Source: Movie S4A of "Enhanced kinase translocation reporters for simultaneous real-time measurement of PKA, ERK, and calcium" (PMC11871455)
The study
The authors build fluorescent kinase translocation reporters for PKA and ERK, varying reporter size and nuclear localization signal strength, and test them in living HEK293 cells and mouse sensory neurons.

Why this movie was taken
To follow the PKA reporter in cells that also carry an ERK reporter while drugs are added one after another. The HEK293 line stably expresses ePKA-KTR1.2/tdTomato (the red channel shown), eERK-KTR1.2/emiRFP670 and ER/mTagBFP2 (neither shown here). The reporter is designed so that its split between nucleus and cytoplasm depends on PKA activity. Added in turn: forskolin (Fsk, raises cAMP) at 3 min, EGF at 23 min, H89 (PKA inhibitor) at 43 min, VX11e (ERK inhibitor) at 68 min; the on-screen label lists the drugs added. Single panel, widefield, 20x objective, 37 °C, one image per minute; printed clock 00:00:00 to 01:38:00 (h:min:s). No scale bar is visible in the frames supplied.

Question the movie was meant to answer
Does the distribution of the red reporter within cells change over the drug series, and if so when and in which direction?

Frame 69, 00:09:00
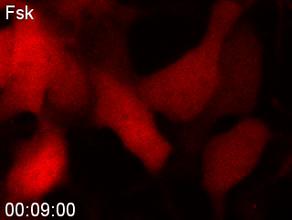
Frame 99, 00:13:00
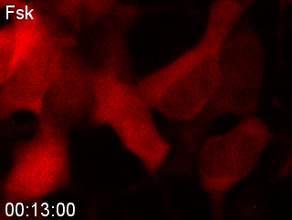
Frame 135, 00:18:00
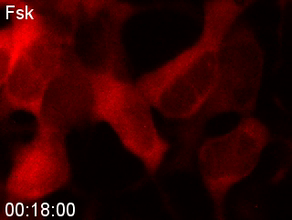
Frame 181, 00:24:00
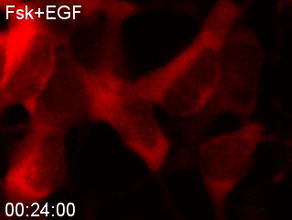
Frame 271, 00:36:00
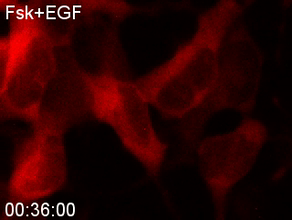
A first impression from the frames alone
The cell that exported reporter sooner after forskolin was slower to refill its nucleus after H89. Seen: the larger neighbour has a dark nucleus by about 11 to 13 min, while the elongated cell is near even until about 18 min. After H89 the order reverses: the elongated cell is near even by 47 to 49 min, while the larger neighbour still has a dark oval at 50 min and a faint one at about 56. Inference: a general difference in nuclear transport speed should make the same cell fast, or slow, in both directions. A reversed order fits better with a cell-specific balance of PKA drive against phosphatase and H89 block, so that a strongly driven cell turns on early and off late. Main caveat: the elongated cell's nucleus never looked as dark, partly because of overlying cytoplasm, so it had less distance to recover. Only two cells show the contrast clearly, and the separate cell fits only partly.

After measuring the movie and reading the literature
Cells differ in reporter balance, not clearly timing
In three measured cells of one movie, the cell that reached an even spread of reporter first after an enzyme was switched on returned to it last after the enzyme was blocked, probably in large part because cells differ in how much reporter they keep outside the nucleus.

First, what could not be tested: no nuclear marker exists after 26 min, there is no optical sectioning or cAMP sensor, and only three cells were measured here. The cause is therefore open.

In HEK293 cells the PKA reporter sits in the nucleus at rest, leaves when forskolin raises cAMP and returns when H89 blocks PKA. The first reader saw that the larger cell (A) emptied its nucleus before the elongated cell (B) but refilled later, and inferred a cell-specific balance of PKA against phosphatase.

The raw order is there in 3 of 3 measured cells. The ratio of cytoplasm to nucleus reached one at 6.1 (A), 7.1 (C) and about 9-10 min (B) after forskolin; after H89 it returned to one at 9.5 (B, tip), 19.7 (C) and about 40 min or never (A). Against this, B measured at its flank usually never returned to one, and B changed shape at about 44-46 min, just after H89.

The stated refutation test was to normalise to each cell's own range. B still exported later, 7-8 against 5.6 min. Import depended on the measure: equal by linear ratio, 3.5 against 4.0 or 1.7 min by nuclear fraction, and slower in A by log ratio, 6 against 3 min. C exported fastest and imported slowest.

A simple account covers much of the raw order. The plateau ratio ranked A, C, B (about 3.1, 1.9, 1.7), and a cell with a higher range crosses any fixed level sooner going up and later coming down. Scaling A's curve with no lag reproduced B nearly as well as free lags at the tip, less well at the flank. But the tip fit places B's return at about 67 min or later, when it happened at 52, and leaves an export lag, so a kinetic remainder is possible.

Other movies do not settle it. S1 shows the raw order weakly, with overlapping import half-times for its early and late exporters. In S5A one cell of two was slower in both directions, which is against a reversal.

B is not slow at exporting in general: the ERK reporter left A and B with half-times of 4.9 and 5.1 min, though that is another reporter and kinase.

The paper plots only averaged ratios (Figs 4B, 5B). Cell-to-cell variation in such sensors is known (PMC7723811); only the pairing of on and off times per cell is left. A modest result: real ordering, probably mostly a set-point effect, cause untested.

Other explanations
1) PKA drive against phosphatase and H89 block giving truly reversed rates, about 25%. For: B's export lag; C fastest out and slowest in; log C/N; the 15-min miss of the set-point fit. Against: equal linear C/N import in A and B; B import changes with disc (4.0 or 1.7); S1 Q v P import overlaps; S5A a4 slower both ways. It could also set the range, so it overlaps with the best explanation. No test of drive or phosphatase was possible.
2) General transport-speed difference between A and B, about 5%. Against, 2 of 2 cells: same ERK-reporter export half-time, A 4.9 (4.9-5.0), B 5.1 (4.9-5.4) min; C 5.9 (5.7-6.1) though it is the fastest PKA exporter. Caveat: another reporter under another kinase, and export only; S5A a4 (slow both ways) would fit this rival.
3) Optical mixing of cytoplasm into the nuclear signal as sole cause, about 10%. For: B's weak contrast at both ends. Against: linear mixing does not move C/N = 1, yet B crosses about 3 min late with both discs.
4) B moving at H89 addition: seen, a contributor to the import half only.
5) Saturation and bleaching: minor.
6) Reporter level: bright B and S1-P are late exporters; not tested.

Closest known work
Nearest: PMC7723811 (opened, passages): ERK relocation sensor in an isogenic clone, single-cell clusters that differ in basal level and dynamics; inhibitor return shown as a population ratio. Same: cell-to-cell differences in set-point and dynamics. Different: ERK, and no per-cell pairing of on and off times in the passages read. What is left as new is only that pairing, in 3 PKA-reporter cells. PMC11871455 (source, opened): same sensor and drugs, mean curves. PMC7283302 (opened): PKA translocation reporter, forskolin/IBMX then H89; no pairing in passages read. PMC8560092 (opened): phosphatase control of PKA with kinetic modelling; background. PMC6170801 (opened): ERK-KTR in zebrafish with inhibitors; no pairing in passages read.

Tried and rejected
Rank correlation of half-times over ten cells (rho -0.2, p 0.58): no support for an inverse relation, and unreliable because the S5A a1 and a6 discs failed. S1 cell P was re-measured at two further cytoplasm places: plateau 0.85-0.99, so still never past even. Fitted import lags for the B tip (-12 to -0.6 min) are broad; the sign says B earlier than A's scaled curve. Flank import lag 0.6 (-0.6 to 1.9) shows no lead. By eye B's ERK reporter seemed to leave first; half-loss was equal. Repeated display frames were collapsed.

